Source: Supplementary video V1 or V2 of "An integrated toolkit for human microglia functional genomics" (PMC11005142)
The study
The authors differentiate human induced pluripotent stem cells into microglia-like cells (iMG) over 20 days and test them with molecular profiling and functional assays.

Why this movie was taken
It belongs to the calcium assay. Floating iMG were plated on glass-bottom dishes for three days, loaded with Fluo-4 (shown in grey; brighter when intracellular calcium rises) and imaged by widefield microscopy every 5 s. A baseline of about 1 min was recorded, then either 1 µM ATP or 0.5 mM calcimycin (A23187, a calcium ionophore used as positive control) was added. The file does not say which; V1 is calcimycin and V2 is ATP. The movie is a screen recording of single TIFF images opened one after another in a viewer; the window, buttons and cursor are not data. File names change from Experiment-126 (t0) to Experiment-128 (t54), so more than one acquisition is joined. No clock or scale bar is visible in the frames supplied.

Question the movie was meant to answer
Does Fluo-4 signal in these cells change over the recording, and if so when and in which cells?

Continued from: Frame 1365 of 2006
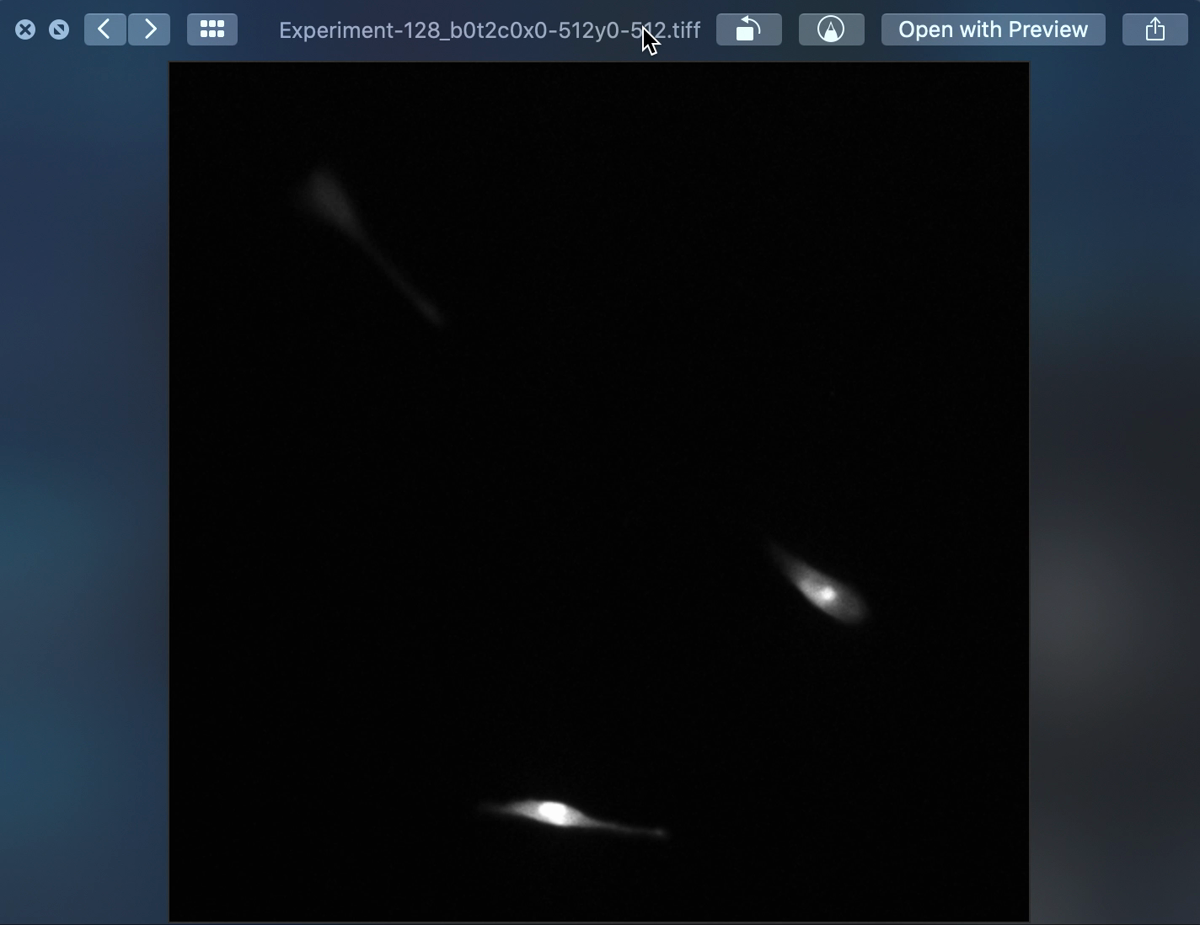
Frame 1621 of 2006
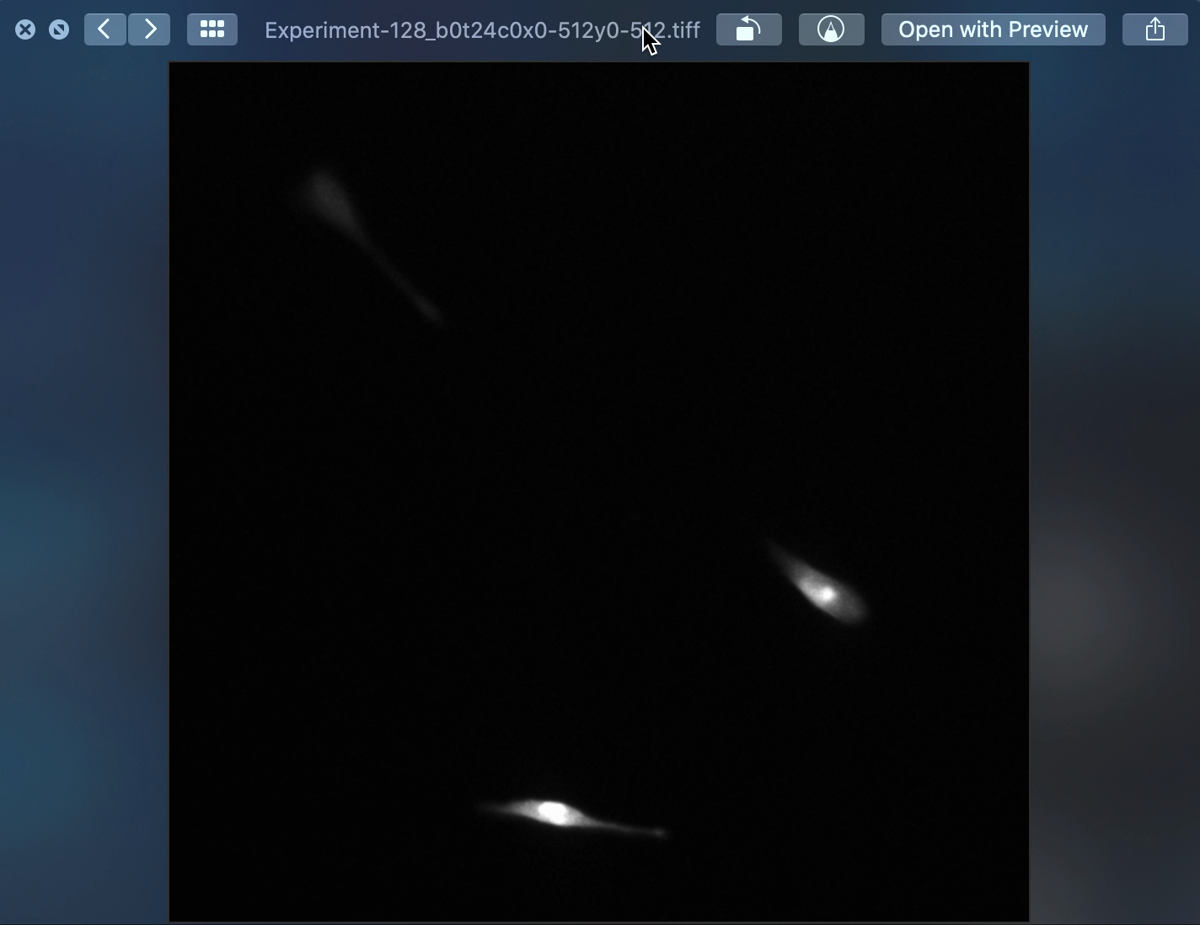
The oval microglia is now slowly raising its Fluo-4 signal on its own, while no cell shows a sharp response to ATP or calcimycin. From t2 to t24 of Experiment-128, about 110 s at the stated interval, the cytoplasm beside its bright spot, its rounded end and its tapered end all gain about 10%. The spindle rises by only 1 to 3%, and the faint cell stays level within its scatter. If this acquisition has its own one-minute baseline, a compound would arrive near t12, yet no cell steps up there or in the minute after.

Because both ends of the oval cell follow its centre and its outline stays the same size and sharp, cell-wide calcium gain is more likely than focus drift or a local patch of dye. Entry slightly outpacing extrusion in this one cell would do it. Calcimycin needs no receptor and would be expected to raise calcium in every cell, so a selective rise argues weakly against fresh ionophore. The spindle's near-white body remains uninformative, but its less bright flanks are readable. The faint process continues to shorten slightly.

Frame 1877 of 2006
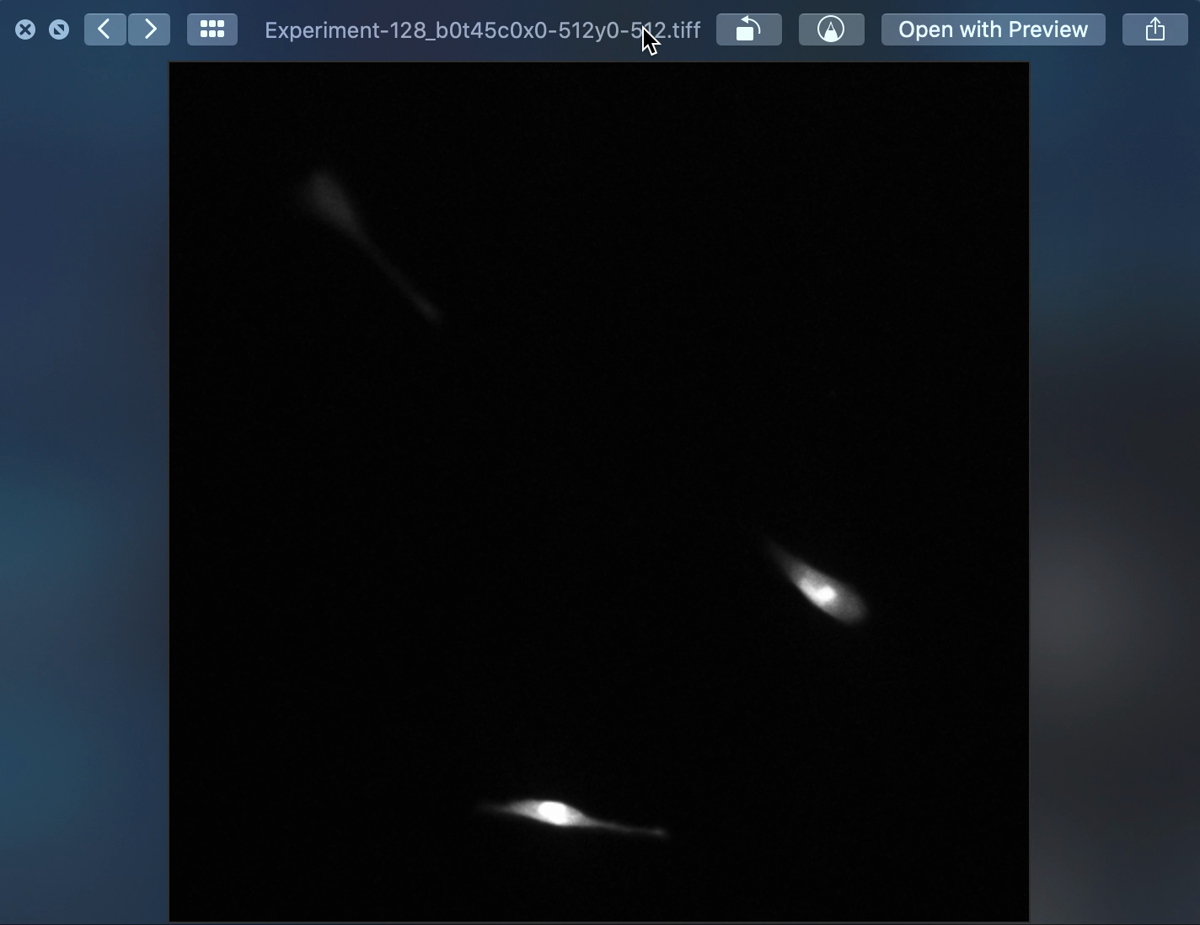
The oval microglia's slow, cell-wide Fluo-4 rise speeds up, while no cell shows a spike or a wave. From t24 to t45, about 105 s at the stated interval, the area beside its bright spot gains about 24%, and its rounded and tapered ends about 17%; the pace roughly doubles after about t35. The spot and the area beside it nearly merge, mainly because the spot is reaching display white while its surroundings catch up. The spindle's less bright flanks and longer process also begin to rise, by about 5%, and the faint cell stays level or a few percent dimmer.

All parts of the oval cell rise together within a constant, sharp outline, which argues against focus drift and against shrinkage concentrating the dye. Free calcium and mobile dye even out across a cell this size, so calcium entry or leak outpacing extrusion throughout the cytoplasm fits best; a modest extra gain near the nucleus could come from organelles or thicker cytoplasm. Dye still becoming active would be expected to slow down rather than accelerate. Light stress, failing pumps or a compound acting unequally could all start such a rise, and the images do not choose among them. The faint process's tip draws in a little further.

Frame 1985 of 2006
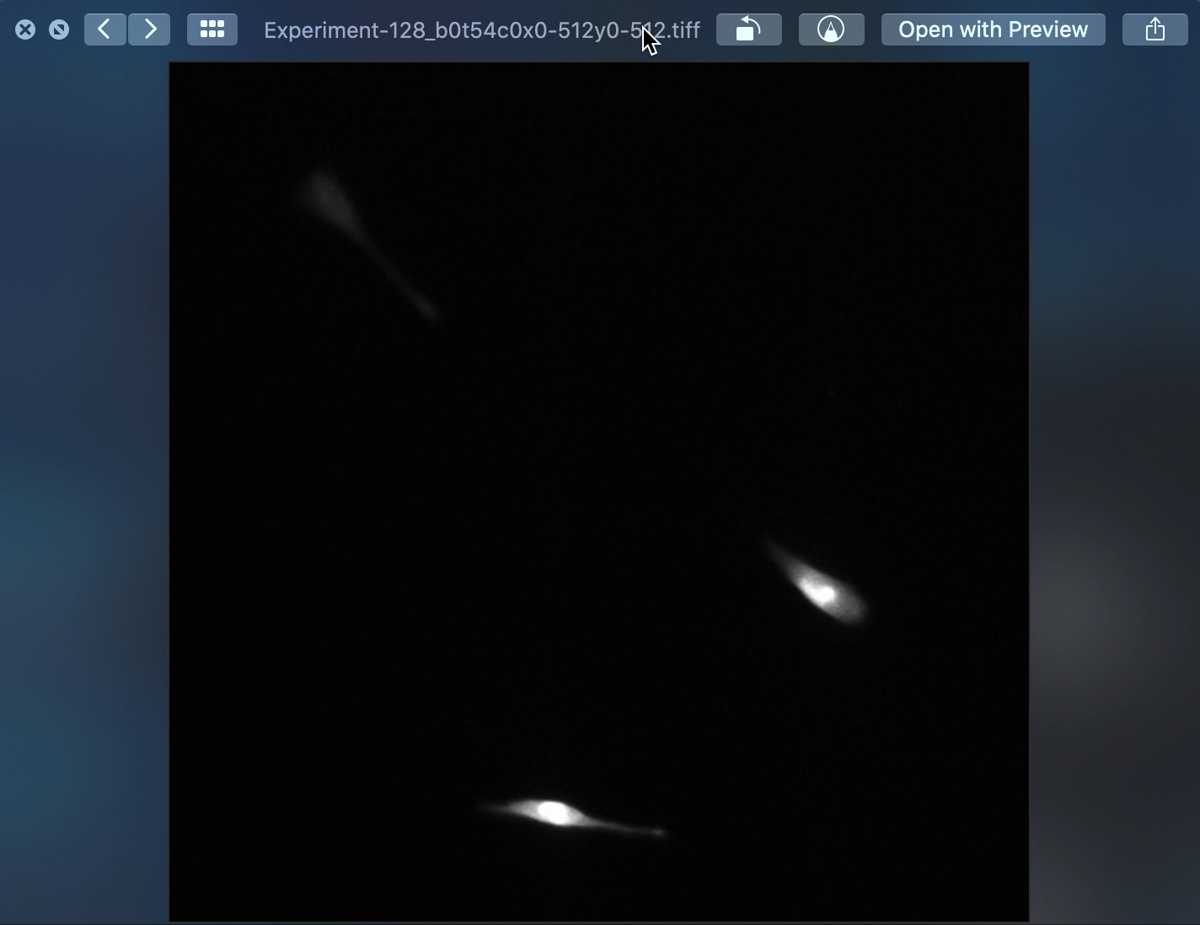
The oval microglia keeps raising its Fluo-4 signal throughout the cell, and the spindle follows weakly. From t45 to t54, about 45 s at the stated interval, the oval cell gains about 11% beside its spot and 8 to 9% at both ends, still at the faster pace. The original spot and its surroundings now form one nearly white area, but this merging mostly reflects reaching display white. The spindle's flanks gain about 3%, and the faint cell does not change. An unequal response across three cells rules out a common gain change as the whole explanation; calcium entering or leaking faster than it is removed, strongest in the oval cell, fits best.

The cause is not shown. A fast ATP-like transient is absent from every cell, and the faint cell has not joined the rise, as effective fresh calcimycin would probably make it do. Slow loss of calcium control under repeated illumination is a possible alternative. The rise has not peaked, and the faint cell's process has by now shortened by about a tenth since late in Experiment-126.

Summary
Microglia keep cytosolic calcium low by pumping it out of the cell and into stores, so both receptor opening and an ionophore can raise it. Three separate iPSC-derived microglia were followed through about 175 images, roughly 15 min at 5 s per image plus unknown pauses. Fluo-4 signal rose steadily in all three from the first image until about t56 of Experiment-126, nearly 300 s, and roughly doubled on the display before levelling off without a spike or decay. Early in Experiment-127 the faint cell's body lost about a quarter of its signal within about 45 s and then stayed level. The oval cell crept upward and during Experiment-128 rose throughout its body at an accelerating pace, by about 40 to 55%; the spindle gained about 10% and the faint cell nothing. The faint cell's process meanwhile shortened slowly. The last few frames return to the first image of Experiment-126, so the final dimming is not a calcium fall.

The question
Fluo-4 signal does change, in three phases: a shared rise (frames 1 to about 600), a fall in the faint cell (about 700 to 800), and a late rise that is strong in the oval cell, weak in the spindle and absent in the faint cell (about 1340 to 1990). Whether the first phase is calcium is doubtful: regions of equal starting brightness rose by nearly the same factor in all three cells, as rising illumination or camera gain would do. The reopened first image looks as dim as at the start, so the viewer's own display did not drift. Slow calcimycin entry followed by a plateau remains possible, since A23187 took up to 500 s to peak in Fluo-4-loaded endothelial cells (PMC8986705). The two later changes are cell-specific and cannot be a common gain change. No cell shows the rapid first peak that ADP evokes in other iPSC-microglia (PMC8906810). The paper's other calcium recording, whose file name mentions both ATP and calcimycin, shows what a clear response looks like: about a minute of near-baseline, then a steep rise within some 25 s in most cells, which keep climbing to about 2 to 3 times baseline. Nothing here matches that onset, so the stimulus cannot be identified.

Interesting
The oval cell's late rise includes both ends of the cell, within a constant and sharp outline, so I favour cell-wide calcium gain over focus drift or dye collecting in a perinuclear patch, with moderate confidence. The apparent merging of its two bright areas is mostly display saturation. Light stress, weakening pumps or an uneven drug effect could start it. A ratiometric indicator, an unstimulated field under the same illumination, and removal of external calcium would separate them.

The faint cell's process shortens by about a tenth over some 10 min, from late Experiment-126 to the end. The swelling near its tip moves inward too, which dimming alone cannot explain, and the other cells drift far less, so I am fairly confident of slow retraction. It runs opposite to the process extension seen when iPSC-microglia meet ADP (PMC8906810). A calcium-independent membrane label, with and without stimulus, would test whether it is linked to treatment.

The faint cell loses signal soon after the second acquisition begins, while its neighbours do not. Calcium clearance and dye leakage both fit, and it is the dimmest cell, so my confidence in the cause is low. Calibrating many cells with ionophore and then EGTA, and blocking plasma-membrane or ER pumps, would distinguish them.

